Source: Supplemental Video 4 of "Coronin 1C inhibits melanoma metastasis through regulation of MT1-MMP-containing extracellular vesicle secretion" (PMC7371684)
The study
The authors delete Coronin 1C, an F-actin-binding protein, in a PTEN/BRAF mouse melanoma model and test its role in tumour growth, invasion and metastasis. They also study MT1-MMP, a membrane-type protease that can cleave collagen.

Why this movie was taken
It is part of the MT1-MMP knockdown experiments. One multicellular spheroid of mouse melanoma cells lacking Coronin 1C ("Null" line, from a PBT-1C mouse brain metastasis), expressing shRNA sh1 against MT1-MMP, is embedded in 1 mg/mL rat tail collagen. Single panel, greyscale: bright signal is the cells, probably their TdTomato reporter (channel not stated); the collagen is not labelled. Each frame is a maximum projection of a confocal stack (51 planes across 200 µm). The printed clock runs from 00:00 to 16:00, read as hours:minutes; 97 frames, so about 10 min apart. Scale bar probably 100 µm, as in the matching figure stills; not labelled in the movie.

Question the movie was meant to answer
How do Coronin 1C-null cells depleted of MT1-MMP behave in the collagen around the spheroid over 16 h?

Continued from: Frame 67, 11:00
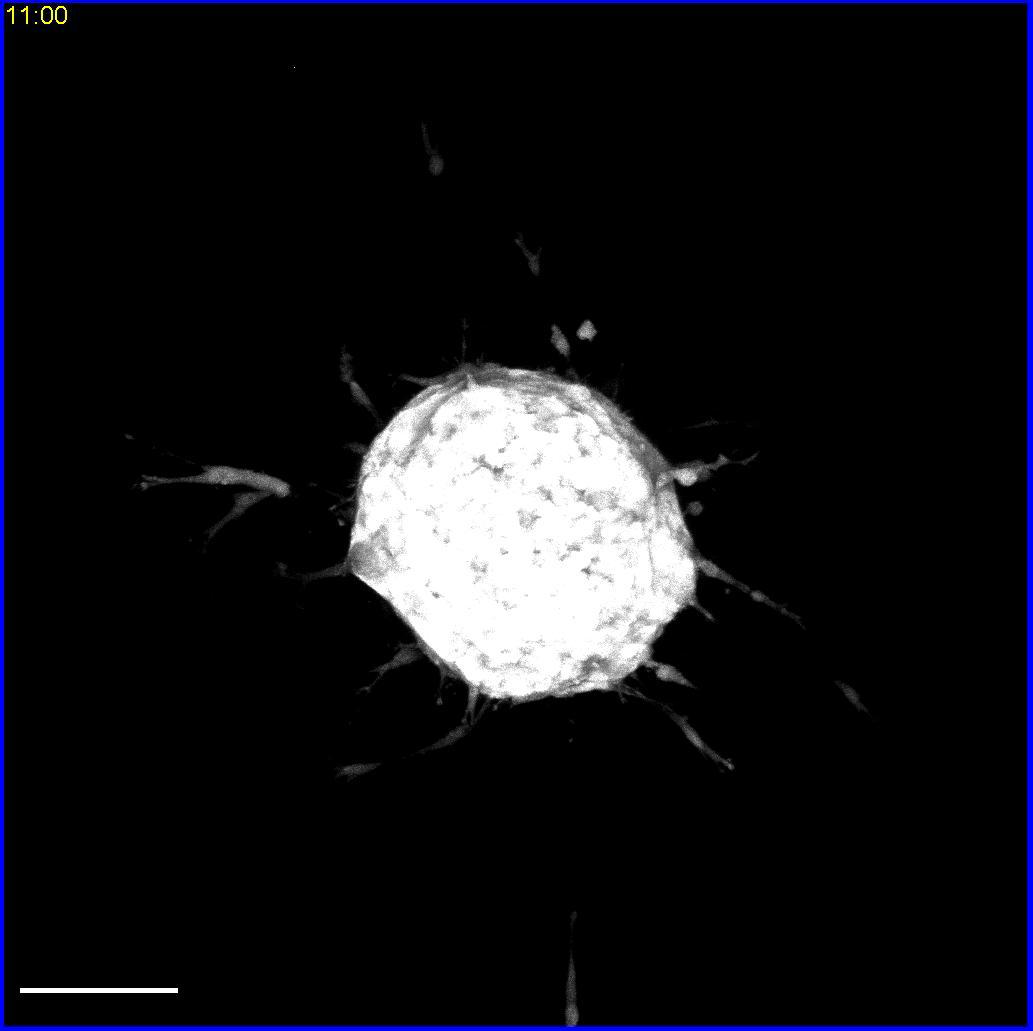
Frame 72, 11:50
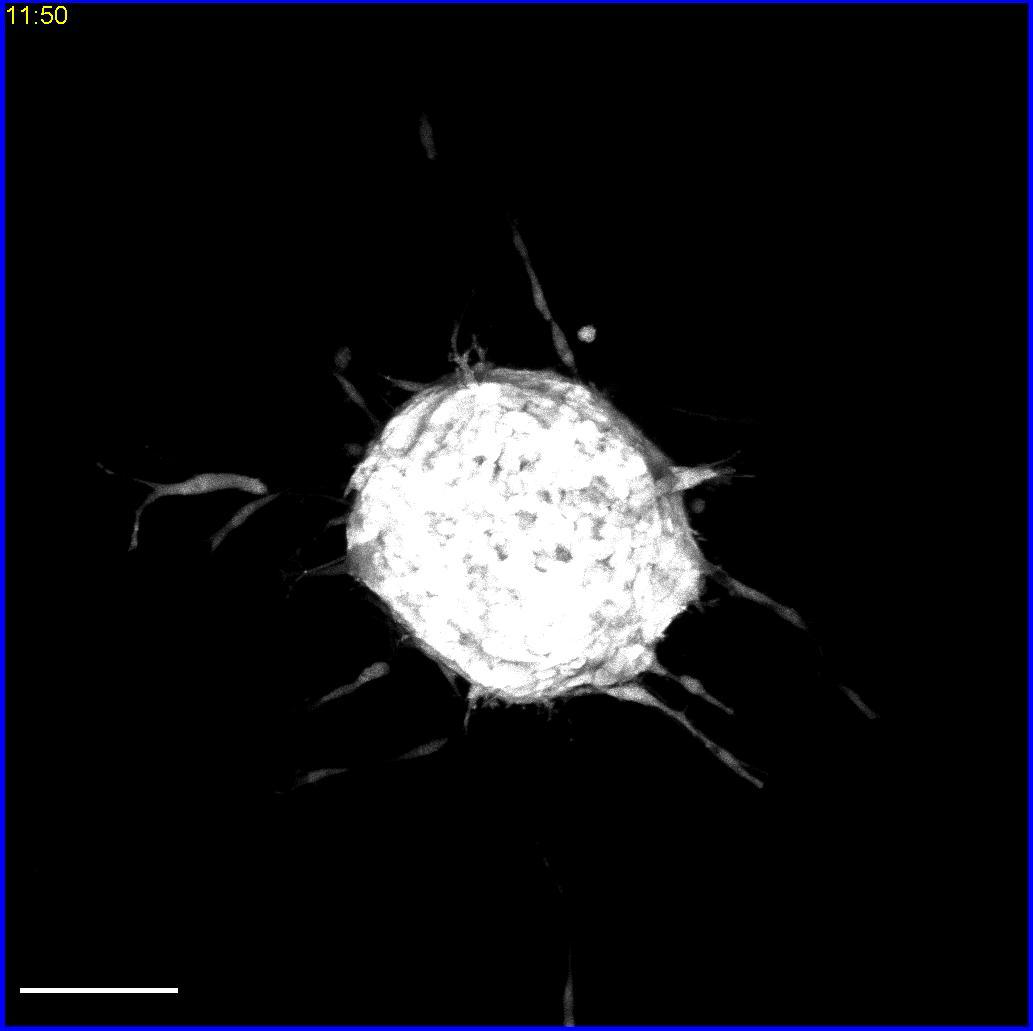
The melanoma cells are separating into individual invaders, while new followers still enter the gel. On the branched flank, the large invader and the smaller cell lying across it come apart. Because they left through neighbouring exits, this is two cells sliding past each other rather than one strand splitting. The larger advances its rear about 15 µm and bends a branch of its fork sideways. The smaller still trails a thin thread toward the spheroid.

On the lower flanks, a branched cell pulls away by about 11:20 with a bulbous rear and tapered front, probably squeezed forward as its rear adhesions release. The double file nearby also loses contact with the spheroid. The opposite strand's tip gains about 20-25 µm as its base thickens, probably with another cell.

Near the top, the leading cell and its follower form an almost continuous chain from about 11:20, with an extra swelling that may be a third body. This again suggests guidance along a shared collagen path. The spheroid's diameter holds.

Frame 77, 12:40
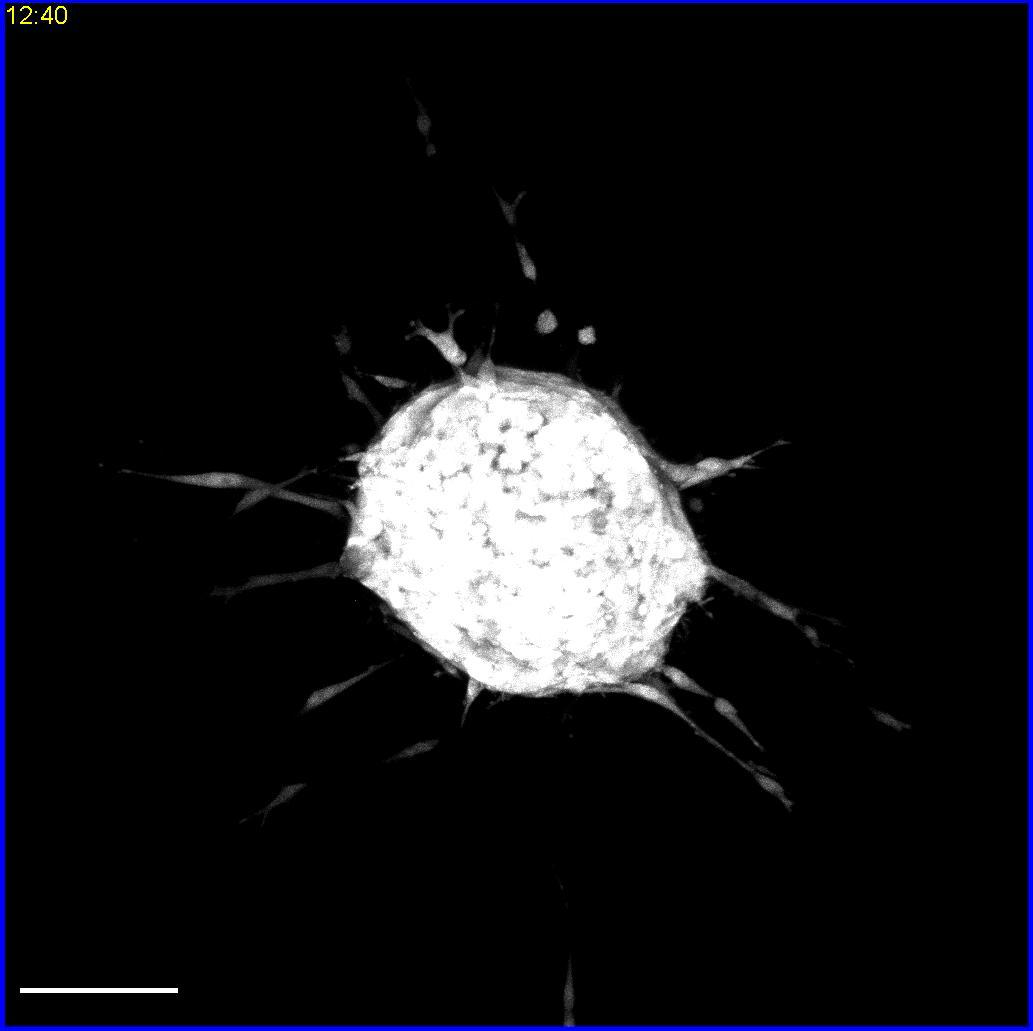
The cells outside the spheroid are now moving their bodies along processes that were already in place. The clearest is the lower-flank cell with the bulbous rear: its swelling travels about 35-40 µm to near the front, leaving a thin tail, while the tip advances only slightly. This supports my guess that the rear contracts and pushes the nucleus forward through a pre-formed path.

Near the top, the chain separates. Its last body rounds up by 12:10-12:20, confirming a third cell, probably through lost adhesion, although mitotic rounding is possible. The front cell forks. At the adjacent pole, thin branched probes are followed by a thick body from about 12:10-12:20.

On the branched flank, the larger cell withdraws its side branch and straightens. A strand from the spheroid now reaches its rear, or its own tail has regained the margin; projection could mimic either. The smaller cell beside it turns round: its outward process shortens as a new one grows back toward the spheroid. Below, another process gains about 50 µm. The spheroid's diameter holds, so individual and file-like escape continues despite MT1-MMP knockdown.

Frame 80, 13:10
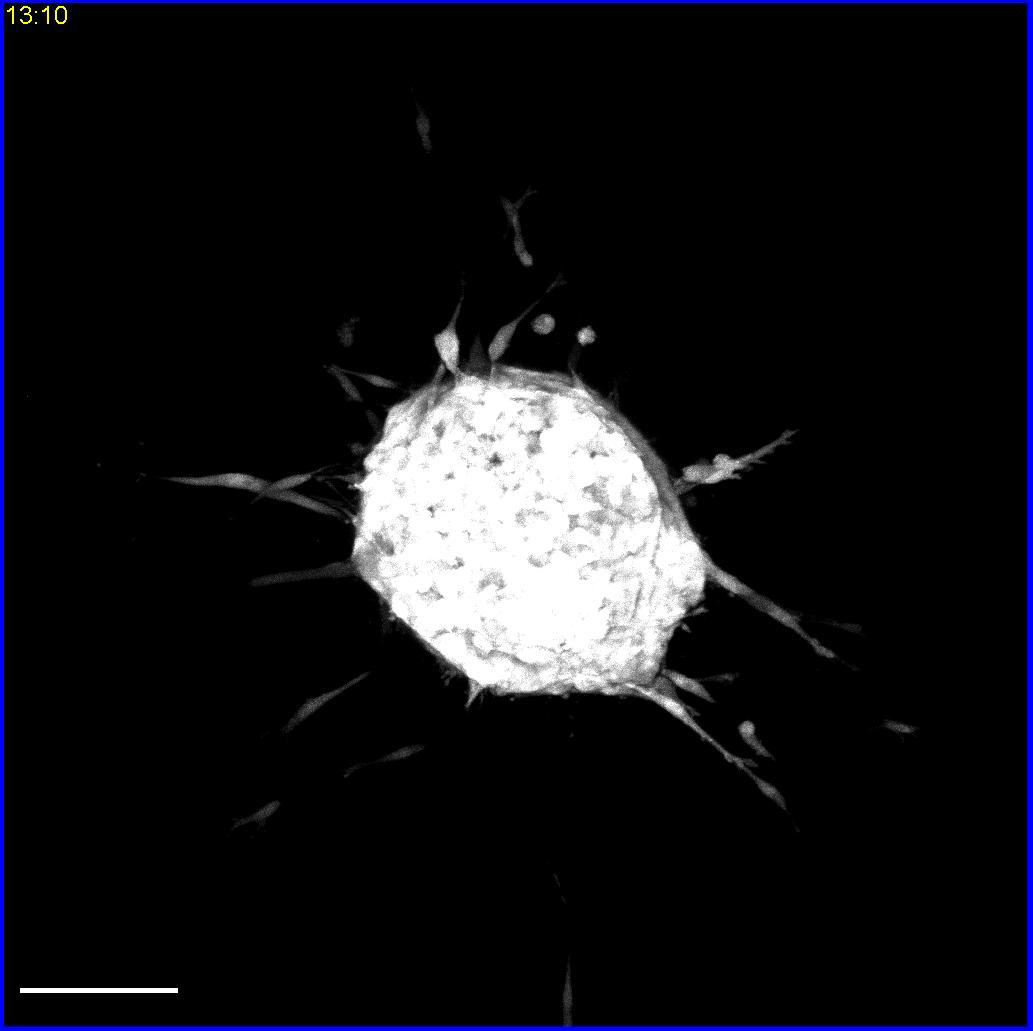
The surface cells are now squeezing out through narrow exits at the pole, while some cells already in the collagen lose ground. Beside the thick body that emerged earlier, a second cell bulges out by 12:50. By 13:10 only a thin neck ties it to the spheroid, and its front reaches about 70 µm beyond the edge. Its neighbour replaces its forked front with one straight process, probably because one branch won better integrin grip and the others collapsed.

On the branched flank, the large invader slips back about 10-15 µm by 13:00, and the process below loses about half of its recent 50 µm gain. This suggests lost front adhesion and contractile recoil. The smaller cell differs: its new process now leads toward the spheroid and its trailing end follows by about 13 µm, so it is migrating inward rather than recoiling.

On the lower flanks, the cell whose body had caught up with its front keeps advancing, and its neighbours also move outward or extend. In one file, the front body separates from its follower and rounds at the rear. Exit therefore continues, but net invasion depends on whether each front holds.

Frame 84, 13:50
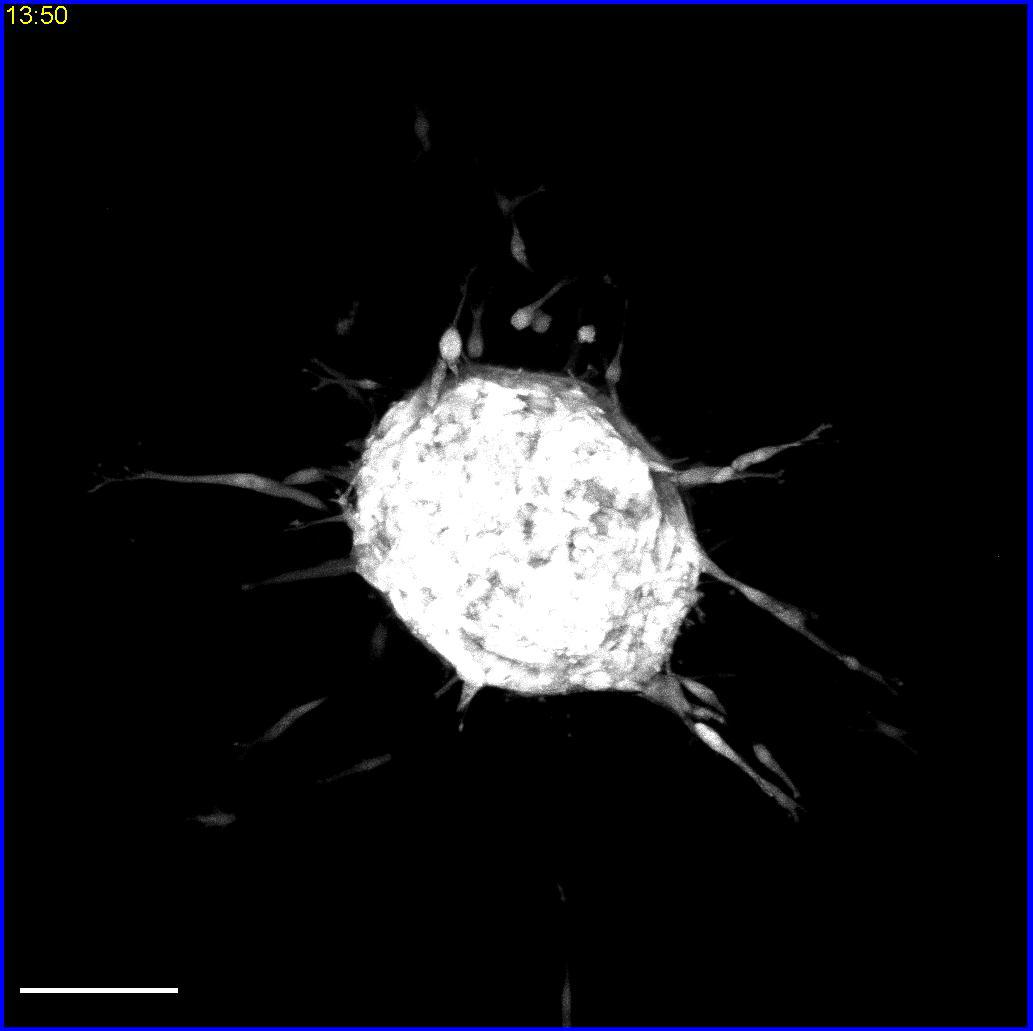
The melanoma cells are regaining grip, and shared strands are resolving into separate invaders. At the top pole, the cell that had squeezed out through a narrow neck lets go, withdraws its rear and rounds its body, which has moved about 20 µm outward behind a front still reaching into the gel. A teardrop-shaped cell takes form near where it left, and another emerges nearby from a spike first seen at 13:20. The bright neighbour still tied to the margin barely advances, so a long front does not ensure progress of the body.

On the branched flank, the large invader stretches its front about 30-35 µm, so its front has regained hold, but its body has not recovered the lost ground. The smaller cell continues about 25 µm back toward the spheroid. Opposite, a lumpy cluster separates into a front cell and a trailing one. Below it, a forked strand loses its side branch as its tip gains about 30 µm, probably because one branch held better.

On the lower flanks, three detached cells each crawl 20-30 µm outward, and a bright follower closes on its leader, consistent with an already passable path. MT1-MMP knockdown has not stopped this movement, though residual protease remains possible.

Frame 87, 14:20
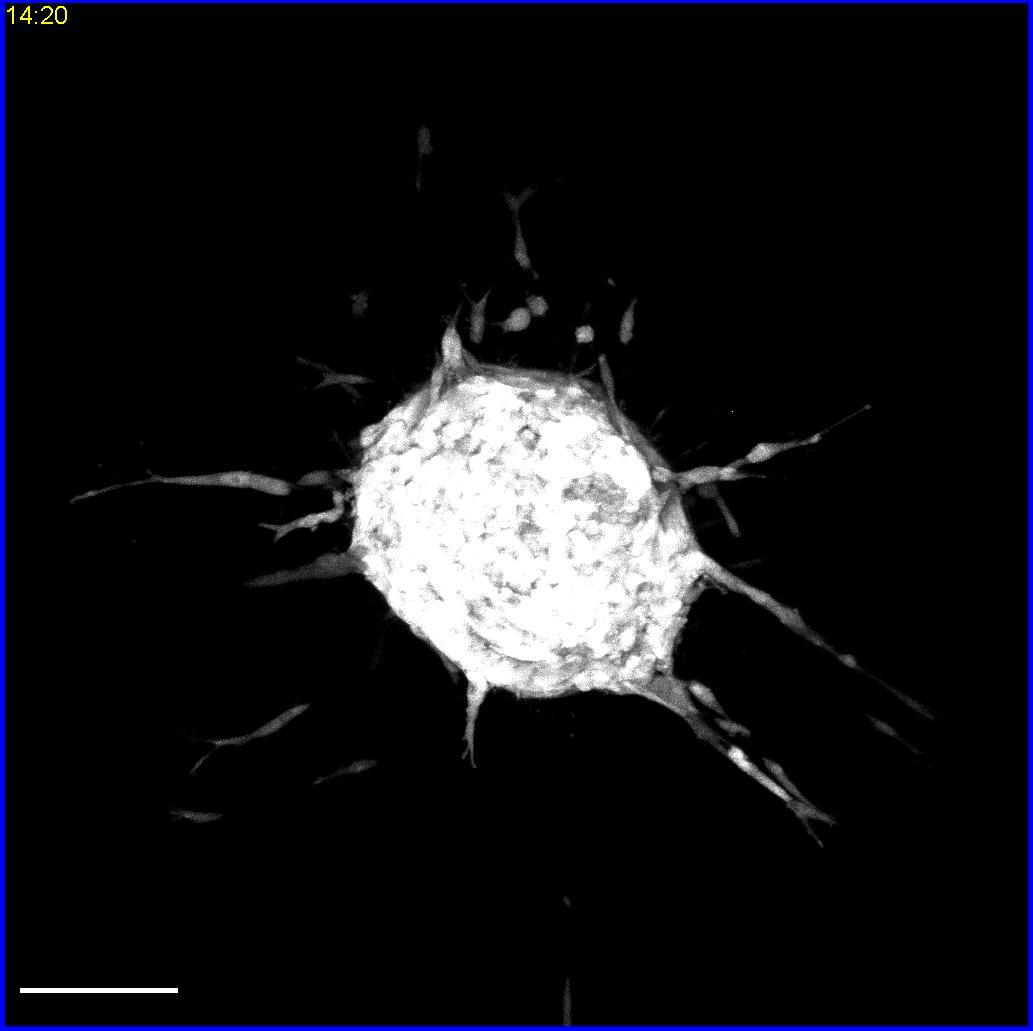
The melanoma cells are recruiting followers into existing exits while advancing in outward files. At the top pole, the cell that had just emerged from a spike clears the spheroid and moves about 30 µm outward. By 14:10 a second body rises behind it on nearly the same line, and by 14:20 it has a process of its own. This fits reuse of an opened path, though not how it was opened. The teardrop-shaped cell near the other exit moves only about 10 µm and forks its front.

On the branched flank, the large invader's rear draws in by about 20-25 µm as its tip gains about 10 µm, probably actomyosin contraction after tail release. Below it, a thin probe becomes a thick, kinked strand, and another process thickens at its base without gaining length, probably a body entering. The smaller cell that turned back now lies close to the margin, so escape can be reversed. On the opposite side, three leading fronts advance about 25-30 µm, and one forks as the bright body moves up behind it.

Some fronts fail: the bright cell still tied to the margin shortens its front, and the earlier escapee beside it rounds its body while keeping a thin process. The furthest escapee extends a process back toward the spheroid. The spheroid's diameter holds, so invasion remains patchy despite MT1-MMP knockdown.

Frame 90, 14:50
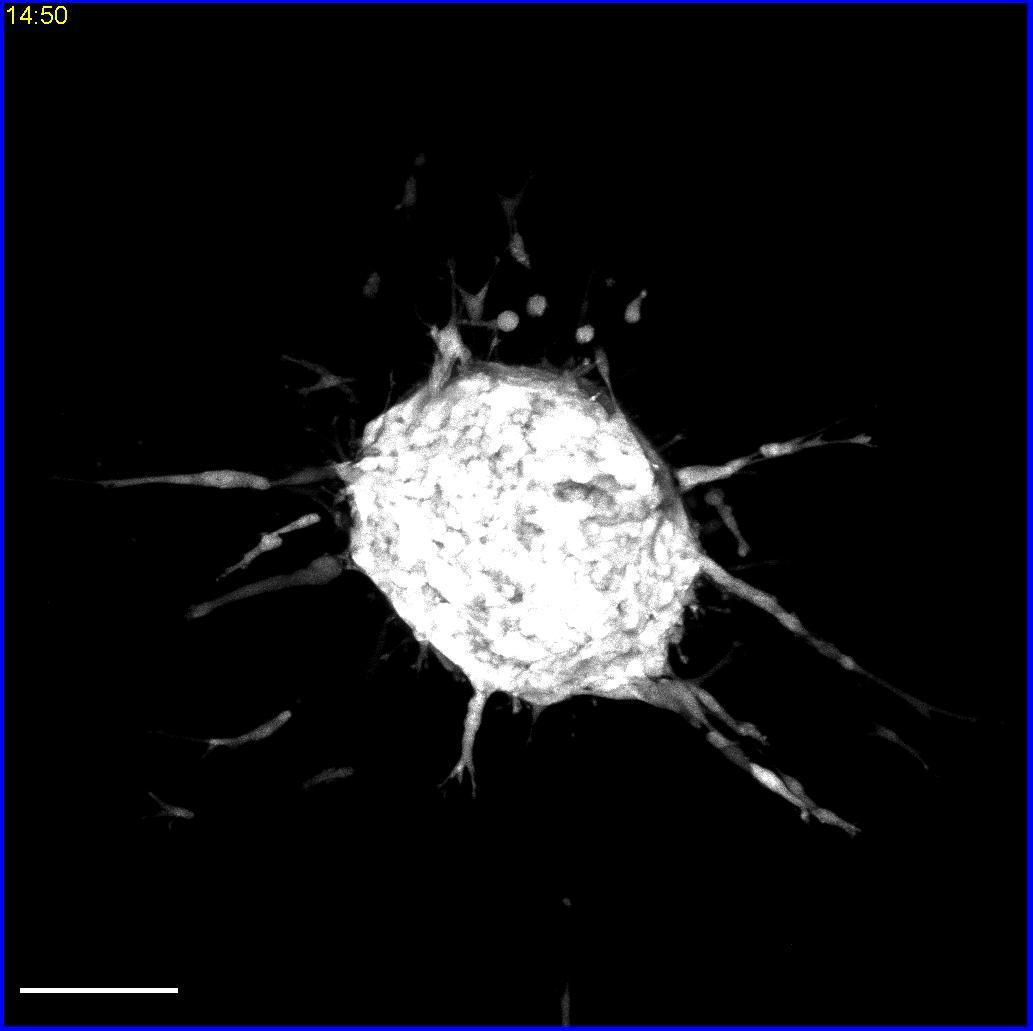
The melanoma cells are converting held fronts into body movement, most clearly on the branched flank. The kinked strand gains about 40 µm at its tip and detaches by 14:40 as a slender cell, its rear straightening as it leaves. Below, the base-thickened process lengthens by a similar amount, with a bulb just outside the margin, supporting my guess that a body was entering. The large invader's rear moves about 15 µm outward while its tip dims, probably contraction without new front grip.

On the opposite lower flank, the bright follower advances roughly 20 µm and the leader's fork collapses to one tip, as if one branch held. The neighbouring strand's tip gains about 25 µm.

At the top pole, the furthest escapee turns back: its body follows the inward process about 35 µm toward the spheroid and leaves a small round piece behind, probably a shed fragment, though a division is possible. An earlier escapee has a spherical body but keeps a thin process, so it has lost spread rather than polarity. The follower at the reused exit branches but its body stalls, so an existing exit does not guarantee advance. The spheroid's diameter holds.

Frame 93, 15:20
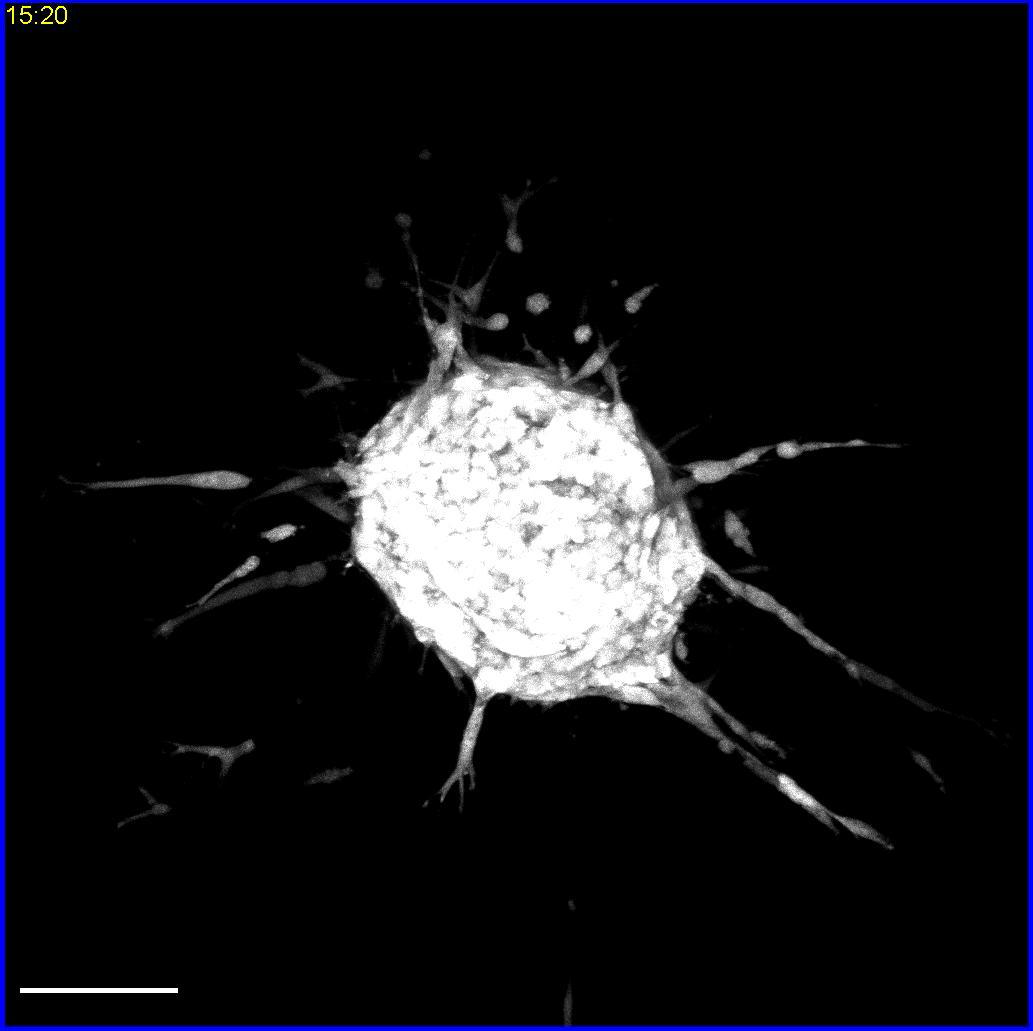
The melanoma cells are breaking shared strands into separate invaders as their fronts pull ahead, again mostly on the branched flank. The slender cell that detached by 14:40 narrows at its middle by 15:00, stays joined until 15:10, then parts into a front piece about 25 µm further out and a compact body behind. It was therefore probably two cells in file, although a division or shed rear fragment is possible. The bulbed process below clears the spheroid by about 15 µm as its tip gains roughly 25 µm. The large invader draws in its rear and becomes teardrop-shaped, while the strand behind it bends onto a different line, so this follower is not simply using its track.

On the opposite flank, the bright follower and its leader each advance about 20-25 µm, consistent with a passable path.

At the top pole, the round cell that had kept a thin process thickens and lengthens it without visibly dividing, favouring adhesion loss over mitosis. The furthest escapee slips another 15-20 µm back and rounds up, while a thin process from the exit reaches it, and a new spindle emerges nearby. The spheroid's diameter holds.

